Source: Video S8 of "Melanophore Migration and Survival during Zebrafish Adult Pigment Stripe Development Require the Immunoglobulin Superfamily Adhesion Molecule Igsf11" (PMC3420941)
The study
The authors study seurat, a recessive zebrafish mutant whose adults have irregular spots of melanophores (black pigment cells) instead of stripes. They look for the affected gene and compare pigment cell behaviour in mutant and wild-type fish during the larval-to-adult transformation.

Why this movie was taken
It is part of the ex vivo imaging of presumptive melanophore precursors. A seurat mutant larva carrying Tg(mitfa:GFP) was decapitated at 7.0 mm standardized standard length and its trunk cultured on a membrane. GFP, shown here as bright in greyscale, marks mitfa-expressing cells, which include pigment cell precursors. This is a single-panel detail of a wider view (Video S7); wild-type counterparts are Videos S5 and S6. Stacks of 10–15 planes, 4 µm apart, were merged. The methods give one stack every 30 min for 18–26 h; the exact duration of this clip is not stated, and no clock or scale bar is visible in the two frames seen. Red and yellow arrows were added by the authors to point out particular cells or places.

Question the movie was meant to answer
How do individual mitfa:GFP+ cells behave over time in the seurat mutant trunk?

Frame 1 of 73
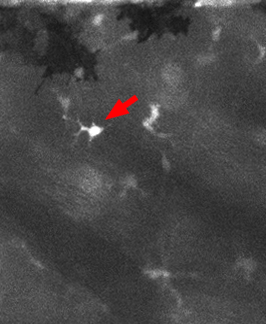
The trunk skin of this *seurat* larva is remodelling from larval to adult pigment pattern, and its mitfa:GFP+ cells are the likely raw material. Mitfa is the transcription factor that drives melanophore specification. In other zebrafish work, adult melanophores come from neural crest-derived precursors associated with peripheral nerves and ganglia, which migrate to the hypodermis beneath the epidermis, make melanin and settle into stripes [PMC3098192]. To do so they must adhere, move, survive and differentiate, so a failure at any of these steps could thin or break up the stripes. The culture lets the authors follow these steps cell by cell in the mutant. GFP alone does not fix fate, since other pigment cell precursors can express mitfa.

At the start, the arrowed cell looks viable and unmelanized, with a compact, strongly GFP-positive body sending several fine, branched processes into the surrounding tissue, as a cell exploring its substrate might. An elongated GFP+ neighbour and several dimmer cells lie scattered around it; the dim ones may express less reporter or lie deeper. Beside the bright seam at the field's edge, probably the horizontal myoseptum halfway up the flank, dark melanophores with ragged, dendritic edges show that melanized cells do exist in the mutant. One frame cannot reveal whether the arrowed cell is migrating, anchored or about to fail.

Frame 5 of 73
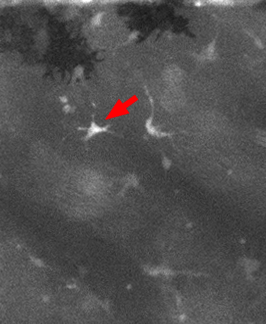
The mutant's mitfa:GFP+ cells are actively remodelling their shape, so the *seurat* defect has not simply frozen their cytoskeleton. The arrowed cell swaps its branched processes on one side for a star of short arms while its body barely moves, as in a cell probing its surroundings without committing to a direction. Its body also spreads and dims, but the first dimming affects every GFP+ cell at once and partly reverses, so it need not mean lower mitfa expression. Its elongated neighbour extends a long, thin process toward the melanophores while its body draws into the bend, probably by actin-driven protrusion coupled to contraction.

The fainter cell beside the arrowed one loses its tail, rounds up and then resolves into two similar, compact bodies. This sequence suits mitotic rounding and division, but early apoptotic fragmentation could look alike without a nuclear marker. Daughters that respread would support division; shrinking or scattering pieces would support death.

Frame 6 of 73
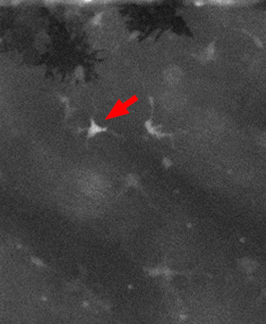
The paired compact bodies beside the arrowed cell have respread, which favours division over death. Within one frame interval, both flatten into dimmer, elongated shapes with fine processes, as daughters do when they rebuild adhesions and protrusions after mitotic rounding. Dying fragments would be expected to stay round, shrink or scatter. The daughters still overlap or touch, so their separation is not clear, and without a nuclear marker division remains an inference. If it is right, at least some *seurat* mitfa:GFP+ cells can proliferate and readhere.

The arrowed cell pulls in or thins several arms, leaving a compact, three-cornered body in the same place. Its elongated neighbour shortens the process aimed at the melanophores and puts out a short side branch near its bend. Both cells are probably trading protrusions through actin turnover without moving their bodies, although slight dimming of the field may hide the thinnest tips.

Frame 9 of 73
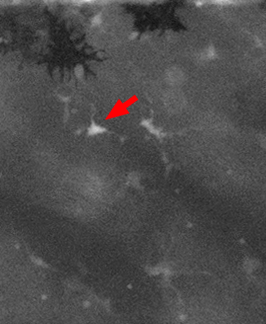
The arrowed cell and its elongated neighbour are still trading protrusions while their bodies hardly travel, so motility machinery is active without producing net migration. The arrowed cell extends a fine process toward the melanophores and on the opposite flank shows a thin one with a swollen tip, while its third arm fades to a detached-looking spot; uneven retraction could do this, or a thin link may be too dim to see.

The neighbour straightens and loses most of its melanophore-directed process. Beyond its other end, a small GFP+ body that had rounded gives way within one frame to two bodies in line, the nearer joined to the neighbour by a thin thread. The small cell may have divided, or the neighbour's process may supply the nearer body.

The presumed daughters lie end to end as a T, one forming the crosspiece and the other the stem, with a small, dim body beside them. Contact between them hides the boundary but leaves the division reading intact. One melanophore's pigmented edge pulls inward, from either melanosome aggregation or process retraction.

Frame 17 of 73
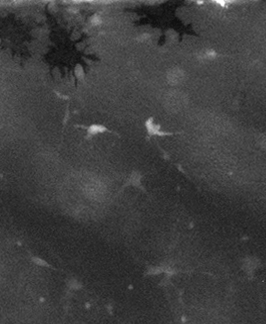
The *seurat* GFP+ cells still reorganize their arms faster than they move their bodies. The originally arrowed cell gives up its melanophore-directed process, briefly extends one on the opposite flank, and ends up almost bipolar, with two opposed arms and its body still in place. Actin-driven protrusion is thus working, but a stable leading edge has not been established.

Its neighbour holds its elongated form for most of the interval, then quickly contracts into a compact, bent body with a blunt arm toward the melanophores and a finer one roughly at right angles. The two bodies that replaced the small round cell move apart along a diagonal line and persist as separate GFP+ swellings, with only a faint thread between the nearer one and the neighbour. Their separation suits two daughter cells or one cell stretching along a guide better than debris from retraction.

The presumed daughters beside the arrowed cell now show a gap between two slender profiles, strengthening the two-cell reading. A dim deeper cell grows several arms, and a melanophore beside the horizontal myoseptum extends pigment into longer lobes, by process growth or melanosome dispersal.

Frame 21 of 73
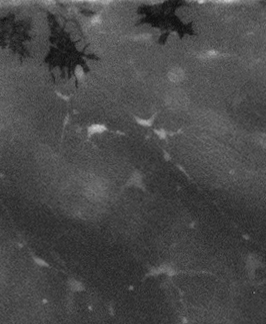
The arrowed cell's neighbour separates into two GFP+ bodies, so this *seurat* mitfa:GFP+ cell has possibly divided. The compaction in the last note, read there as simple contraction, may have been preparation for mitosis. From the compact, bent form it becomes two similar bodies with a clear gap; one frame in between only repeats an earlier one, and the wider view of the same trunk shows two lobes joined by a narrow waist at that time. Over the next two frames both bodies stay intact and keep or extend fine arms: one becomes a crescent with two opposed processes, the other stays compact with a side process. Such respreading argues against apoptotic fragmentation. Full rounding was not seen, though, so two overlapping cells moving apart, or one cell thinned at its waist, remains possible without a nuclear marker.

The two swellings beyond them persist, making retraction debris unlikely and separate thin cells more so. The arrowed cell stays blunt and keeps a beaded process toward the new pair, still without net migration.

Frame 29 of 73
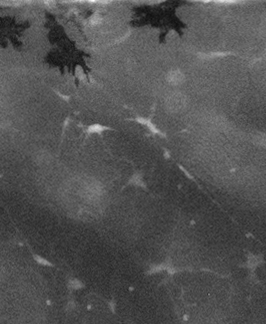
The possible division of the arrowed cell's neighbour now looks less secure, because its two GFP+ bodies have rejoined. They stay apart for one more frame, then form one continuous oblique profile that persists to the end. Daughters could be touching or overlapping, or still linked by a bridge, but a single cell could also have thinned at its waist and refilled it. The joined profile puts fine arms out of its upper end, while the compact body's former side process is left as a faint, apparently detached strand, as in strained retraction.

The arrowed cell extends its process toward the pair, then withdraws it to a short taper and grows several fine arms on the opposite flank. Its body remains in place, so protrusion still is not producing net migration.

The two swellings now align with a long, straight GFP+ strand, favouring separate thin cells or a persistent process, possibly guided by a nerve or tissue boundary. The nearest melanophore's pigmented side arms shorten late, through retraction or melanosome aggregation.

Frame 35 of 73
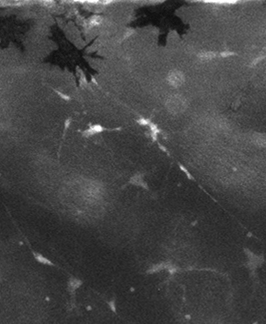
The arrowed cell's neighbour is now aligned with a long track that probably guides cell extension, while its body stays put. The joined GFP+ profile turns knobbly, and its lower end reaches the nearer swelling. A faint, intermittent strand continues from its upper end toward the nearest melanophore. A second GFP+ strand, bearing another cell, runs nearly parallel across the trunk, strengthening the case for a nerve or myotome boundary. The continuous profile leaves the earlier division unresolved.

The arrowed cell loses most of its fine flank arms and, late in the interval, lengthens its process toward the neighbour, ending in a small swelling. It is becoming more polarized, perhaps by favouring one adhesion site, but still without net migration.

The melanophore reverses its recent shortening: pigmented arms spread on the side facing these cells while its opposite end draws in. GFP+ projections appear at that edge before pigment advances there, so they may be the melanophore's own melanin-free leading processes, or a GFP+ cell beneath it.

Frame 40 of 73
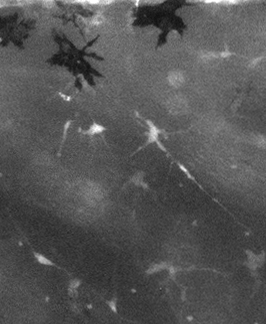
A small mitfa:GFP+ cell between the melanophore and the arrowed cell is probably starting to die, the first sign in this clip that *seurat* may lose precursors. It is one of the two presumed daughters from the early division, the former crosspiece; its sister, the slender cell beside the arrowed one, stays smooth. The dying daughter shortens from a spindle into a bent form, turns speckled, and ends as a cluster of bright GFP+ clumps. Apoptotic blebbing and fragmentation would do this, but violent blebbing before recovery remains possible; pieces that scatter or vanish would settle it.

The arrowed cell's neighbour instead spreads from a knobbly profile into one star-shaped body with several arms. The nearer swelling becomes continuous with one of these arms, so the star could be a single cell or overlapping cells, and the earlier division stays unresolved. The neighbour thickens a process along the track toward the melanophore, then pulls it back to a short, swollen-tipped arm as the faint strand beyond disappears. That strand was therefore perhaps the cell's own process rather than a separate fibre.

The arrowed cell withdraws its leading process and keeps a fine arm on another flank, so the polarity suggested last time was transient. Neither body migrates appreciably.

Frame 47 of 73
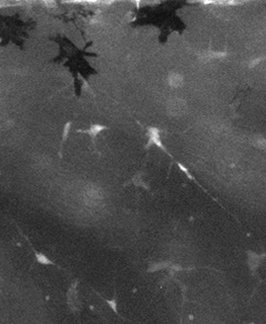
The small GFP+ cell near the melanophore has most likely died, so this *seurat* trunk is probably losing mitfa:GFP+ cells. Its bright clumps stay condensed in one place for most of the interval without putting out new arms, then vanish between two consecutive frames. That fits apoptosis, followed by engulfment or loss of GFP as the membrane fails, and makes recovery from blebbing unlikely. No phagocyte is visible, and sudden departure from the imaged depth is not excluded.

Surrounding cells remain intact, so this is not a general collapse of the culture. The arrowed cell blunts, then tapers again without travelling. Its neighbour retracts most side arms but keeps its track-aligned axis, and a faint strand toward the melanophore reappears, leaving open whose process it is. The melanophore sends a pigmented lobe toward these cells as its other arms shorten. A GFP+ projection runs alongside that lobe, not filled by pigment, which slightly favours a separate GFP+ cell there.

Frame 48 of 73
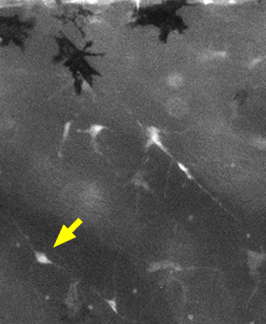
The *seurat* cells make only modest changes over this single interval, and none of the GFP+ bodies travels or disappears. The authors' new arrow picks out a different mitfa:GFP+ cell, the one on the parallel track. Its body becomes slightly rounder and its two opposed processes look fainter, as if it were easing its grip on the track. Such compaction could precede division, blebbing death or simple reshaping, and one frame cannot separate these.

The originally arrowed cell strengthens and lengthens a process away from the horizontal myoseptum. Its track-aligned neighbour extends a faint side arm, and a thin filament beside the bright swelling grows longer, so actin-driven exploration continues.

The nearest melanophore spreads pigment into longer, finer arms, by melanosome dispersal or process growth. One arm now advances along the GFP+ projection, leaving it between two pigmented lobes. This weakens my earlier lean toward a separate cell, since the projection could be the melanophore's own unpigmented web.

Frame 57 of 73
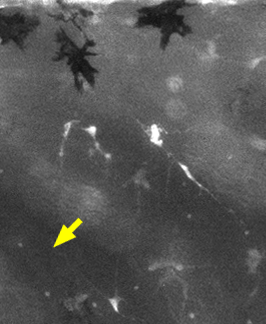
A second *seurat* mitfa:GFP+ cell has most likely died, and a third may be following, so precursor loss now looks repeated in this trunk. The newly arrowed cell is smooth at first, then condenses into bright clumps while still holding thin processes along its track. It later breaks into a string of fragments, and body, fragments and processes are all gone two frames later. This sequence fits apoptotic blebbing and fragmentation, followed by engulfment or GFP loss, though no phagocyte is visible. The earlier compaction was therefore probably a prelude to death.

The track-aligned neighbour of the originally arrowed cell is also turning into bright, knobbly clumps, and its link to the swelling thins. The swelling stays smooth and extended, favouring a separate cell. Recovery of the neighbour remains possible.

The originally arrowed cell lengthens its swollen-tipped process with little body movement. Another GFP+ cell farther along the lost cell's track also stays intact, arguing against general culture collapse. Between those two sites, a dim GFP+ cell changes shape and dark speckles spread around it, as a precursor starting to make melanin would show, or a deeper melanophore coming into view.

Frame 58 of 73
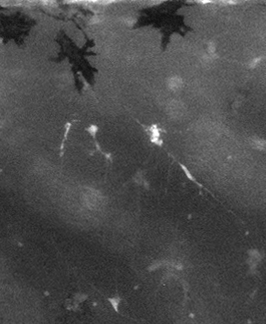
The site of the second lost *seurat* cell stays empty, with no GFP+ body or fragments returning. This supports death over a brief retraction, although departure from the imaged depth is still possible.

The originally arrowed cell's track-aligned neighbour remains in the condensed, clumped state that preceded disappearance in the other two cells. Its bright lobes look a little more granular, as blebbing apoptosis would produce, but it keeps its place and fine arms, so it has not yet been lost. The swelling beyond it is still smooth and extended, again behaving like a separate, healthy cell.

The originally arrowed cell rounds its body and shortens the small arm facing the slender GFP+ cell beside it, while its long process persists and its swollen tip puts out a fine branch. That slender cell thins and looks more beaded, from either ordinary retraction or early stress.

The nearest melanophore keeps its pigmented lobes around a now clearer GFP+ projection, whose owner remains unresolved.

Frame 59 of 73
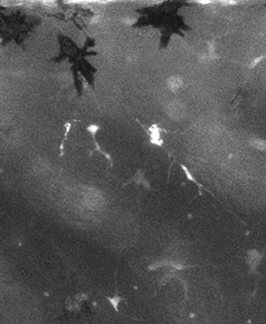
The clumped *seurat* cell on the track is still condensed but not yet lost, so its probable death is a drawn-out process rather than a sudden collapse. Its lobes pack into a denser, brighter GFP+ mass while its arm toward the melanophore and its side arm persist. Dim, deeper cells also look crisper, so a focus or exposure change may explain part of that brightening. Packed lobes suit ongoing apoptotic blebbing, but the attached arms mean that recovery is not excluded.

The slender cell beside the originally arrowed one becomes more clearly beaded, with bright knots joined by thin links. It may be under early stress, although retracting processes can bead too. The originally arrowed cell looks healthier: its body flattens into a smooth wedge, and the swollen tip of its long process narrows and extends onward, as active protrusion would do, again with little body movement. The separate cell beyond the clumped one also stays smooth and keeps its side branch.

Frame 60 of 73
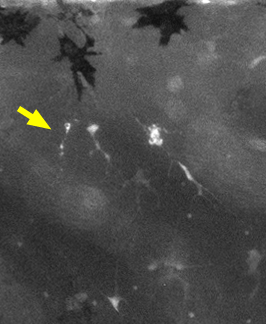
The slender *seurat* cell beside the originally arrowed one is now probably breaking up, making it the likely next loss. The authors' new arrow picks it out as its thin links fade and its knots separate into isolated beads, while its upper end becomes a small GFP+ ring around a dark centre, perhaps a bleb or vacuole. This strengthens the stress reading over ordinary retraction, but the whole field has dimmed slightly, so fine connections may persist unseen.

The clumped cell on the track resolves into rounded lobes around a bright core, as blebbing apoptosis would produce, although it still holds its main arm and has not been lost.

The originally arrowed cell keeps a smooth body and its long process, but the onward extension at the tip fades, by retraction or dimming. The separate cell beyond the clumped one stays smooth, and a dim, deeper cell shows several long, fine arms, so loss remains selective rather than culture-wide.

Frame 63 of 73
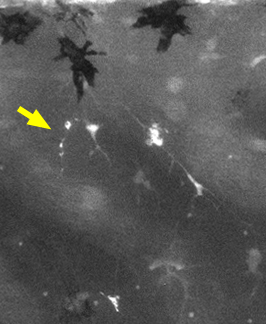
A further *seurat* mitfa:GFP+ cell is probably starting to die: the one that had stayed intact farther along the second lost cell's track, now isolated. Its smooth triangular body becomes bright and knobbly step by step as its long process fades, resembling the early condensation of the cells already lost. Reversible blebbing cannot yet be excluded. Beside it, dark pigment keeps spreading around the dim GFP+ cell, as in a precursor melanizing, although a deeper melanophore could be coming into view.

The newly arrowed slender cell remains as separate beads, and its upper piece is still a small GFP+ ring around a dark centre, so a bleb or vacuole persists without condensing further. The clumped cell stays lobed and keeps its arm, which looks longer at the end, partly because the whole field brightens.

The separate cell beyond it behaves differently: its thickest part shifts along the track away from the clumped cell, leaving a thin trailing process. This looks like cell-body translocation, so some mutant cells can probably move even as others fail. The originally arrowed cell's process loses its swelling and becomes slender, while its body stays smooth and in place. A dim, deeper cell withdraws its arms into rounded lumps, by contraction, early stress or drifting focus.

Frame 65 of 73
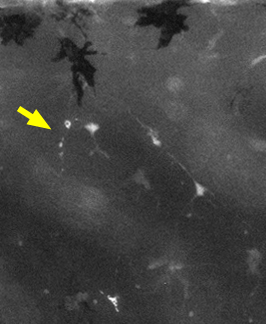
The clumped *seurat* cell on the track has abruptly lost most of its GFP+ mass, which makes its death more likely. Within one frame interval its bright lobes shrink to a small, dimmer remnant with a detached speck beside it, about a third of the former signal, and the speck is gone one frame later. The field had not yet dimmed appreciably, so this is not just exposure. Apoptotic lobes bursting, leaking GFP or being engulfed would fit. However, the remnant stays on the track with its arm toward the melanophore, so it could be a survivor that has resorbed its blebs, or a second cell that the lobes had hidden. It lies about where the lower of the neighbour's two bodies once sat, which would suit one sister dying over the other but does not prove it.

The separate cell beyond it finishes drawing its body into a compact triangle, leaving a thin trailing process, which supports the earlier translocation reading. The slender cell stays as beads and its upper piece remains a ring. The isolated knobbly cell persists. The originally arrowed cell broadens while its process fades, partly from dimming.

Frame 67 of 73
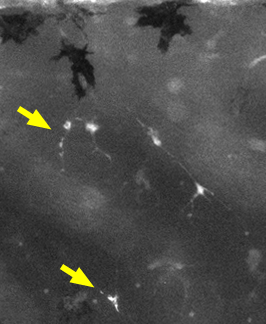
The isolated *seurat* cell, which the authors now arrow, is probably still in early apoptosis rather than recovering. Its GFP stays packed into bright, knobbly lobes, and its fading process is reduced to a bright fleck cut off from the body. It has not fragmented or disappeared, so its loss is not yet shown.

The slender cell's beads keep their places, and faint links between them show again, so they may still be strung on a thin process rather than fully separated, as I suggested earlier. A faint arc also runs from its ringed piece toward the originally arrowed cell, whose body turns lumpier as its lower process lengthens. That could be early blebbing or ordinary reshaping.

The remnant on the track persists, which favours a survivor or a previously hidden cell over complete death. The separate cell beyond it spreads from a triangle into a star with several fine arms, as a healthy cell resuming exploration after moving would. The nearest melanophore draws its pigmented tips in, by retraction or melanosome aggregation.

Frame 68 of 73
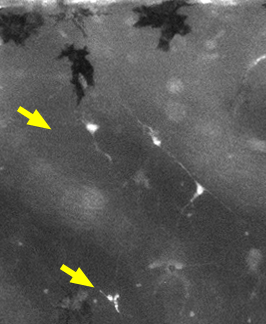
The arrowed slender *seurat* cell has most likely died, the third mitfa:GFP+ cell to vanish after breaking up. Its ringed piece and all its beads disappear together within one frame interval, while nearby GFP+ cells stay bright, so dimming or a focus change cannot explain it. Simultaneous loss suits the end of apoptosis, with fragments engulfed or their membranes leaking GFP, though no phagocyte is visible. This was the sister of the first cell lost, so both products of the presumed early division are now gone: proliferation occurred, but it added no lasting cells here.

The originally arrowed cell, right beside it, becomes a smooth triangle with its lower process intact and short, faint arms near where the arc ran. Its lumpiness was therefore probably ordinary reshaping rather than early blebbing.

The isolated arrowed cell is now more clearly beaded, as in continuing blebbing, but a thin link again joins its body to the fleck I had called cut off. The track remnant persists with a longer, branched arm, favouring a living cell. The separate cell beyond it trades its star of arms for a tapered shape along the track, still actively probing.

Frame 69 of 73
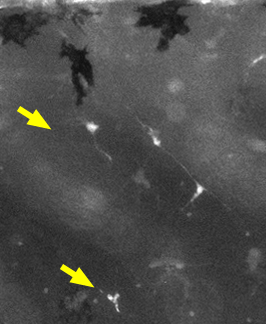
The site of the lost slender *seurat* cell stays empty, with no beads or ring returning, which supports death over a brief dip out of focus. The isolated arrowed cell, by contrast, is still not lost: its GFP stays packed in bright knobs, while the link to its outlying fleck fades again and the fleck dims. This could be a dying cell giving up a process, but that link has come and gone before, so it is weak evidence of progress towards death.

The surviving cells change only modestly. The originally arrowed cell keeps its compact body and lower process, and its short arms toward the vacated site become a diffuse fringe. The track remnant holds its branched arm and shows a faint veil beside it, perhaps a thin spreading lamella, as a living cell would make. The separate cell beyond it barely changes. The nearest melanophore blunts its pigmented tips slightly, by melanosome aggregation or retraction, and the unpigmented gap between its lobes remains.

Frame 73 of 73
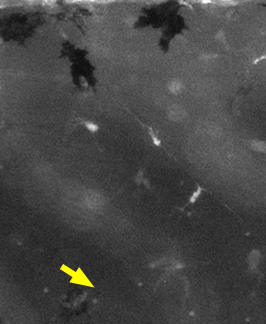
The isolated arrowed *seurat* cell has most likely died, the fourth mitfa:GFP+ cell to vanish after becoming knobbly or breaking up. Its bright lobes and thin link persist for two more frames, then body and process disappear together within one interval and do not return, while other GFP+ cells remain visible. Abrupt loss after long blebbing fits apoptosis ending in engulfment or GFP leakage, though no death marker or phagocyte is seen. Repeated loss of precursors could leave too few melanophores for stripes, but tying it to the mutation needs the wild-type movies. Next to the emptied site, the dim GFP+ cell keeps its place amid dark, ragged pigment that has deepened further, so another precursor may be differentiating as this one dies.

Survivors keep remodelling. The originally arrowed cell gradually loses its lower process and fans fine arms from the opposite flank, with its body in place. The track remnant persists, favouring survival. The separate cell beyond shifts its body into its side arm and turns lobed, through movement or early blebbing.

The nearest melanophore's longer lobe shortens, leaving faint GFP beyond the pigment, perhaps its own cytoplasm after melanosomes withdrew.

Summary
In zebrafish, adult melanophores arise largely from nerve-associated, neural crest-derived precursors that must adhere, move, survive and make melanin [PMC3098192]. In this *seurat* trunk, mitfa:GFP+ cells keep remodelling their processes, but most bodies travel little. I give frame numbers because 73 frames at 30 min would exceed the stated 18–26 h.

The first arrowed cell extends and withdraws arms throughout (frames 1–73) and survives nearly in place. A fainter cell beside it rounds at frame 4, becomes two bodies at 5 and respreads as two lasting cells, so it very probably divided. The arrowed cell's neighbour forms two bodies by frame 19, which rejoin from frame 23, leaving its division unproven.

Losses come later. Four GFP+ cells become knobbly or fragmented and vanish, at frames 47, 57, 68 and 72, most likely by apoptosis; the first and third are the two sisters from the early division. The neighbour also clumps by frame 54 and at frame 64 abruptly loses about two thirds of its GFP signal, but a remnant with processes persists. A separate cell shifts its body along the same track over frames 57–65. The nearest melanophore remains but draws away from the horizontal myoseptum, and its pigmented area falls by about 30% (frames 5–73).

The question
The movie answers partly. Individual mitfa:GFP+ cells in this *seurat* trunk are motile at their edges, mostly poor at net migration, able to divide, and repeatedly lost. The first arrowed cell's body never strays more than about 5 pixels between frames 2 and 73. In the wild-type detail (Video S6), one arrowed cell crosses most of the field, though a bright neighbour largely stays put. The second lost cell is intact at 48 and gone by 57. The slender cell is beaded at 63 and gone by 68, and the isolated cell is knobbly at 63 and gone by 72. Blebbing followed by abrupt, lasting disappearance supports death, but no death marker confirms it. Fragmentation also occurs in the wild type, where the authors call it rare, so death itself is not unique to the mutant. One small field cannot give rates, separate the mutation from culture stress or phototoxicity, or show that these cells were all melanophore precursors.

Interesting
1. *Possible new melanization.* A dim GFP+ cell near the isolated lost cell (frames 21 and 48) acquires a speckled dark patch that is absent until about frame 41 and then grows and darkens steadily to 73. Several similar dark, branched cells appear across the wider view (Video S7). Some mutant precursors may therefore still differentiate. Confidence is moderate, since deeper melanophores could have come into view. Single-plane brightfield with GFP, and a melanin-synthesis inhibitor, would test this.

2. *Partial loss with a surviving remnant.* The clumped track cell loses most of its GFP+ mass at frame 64, yet a process-bearing body persists to 73. It could be recovery from blebbing or a second, hidden cell, perhaps the lower of the two bodies seen at frames 19–22. Confidence in persistence is high, in cause low. Mosaic membrane and nuclear labels with a caspase reporter would distinguish them.

3. *Shared tracks.* GFP+ cells and processes align along two nearly parallel lines (frame 48). In Video S7 such lines recur once per segment and mirror across the horizontal myoseptum, as vertical myosepta do. In other work mitfa:GFP+ cells emerge along vertical myosepta and move along nerves [PMC3098192]. Confidence is high for alignment with segment boundaries, low for what guides the cells. Axon and boundary labels, then nerve ablation, would test it.

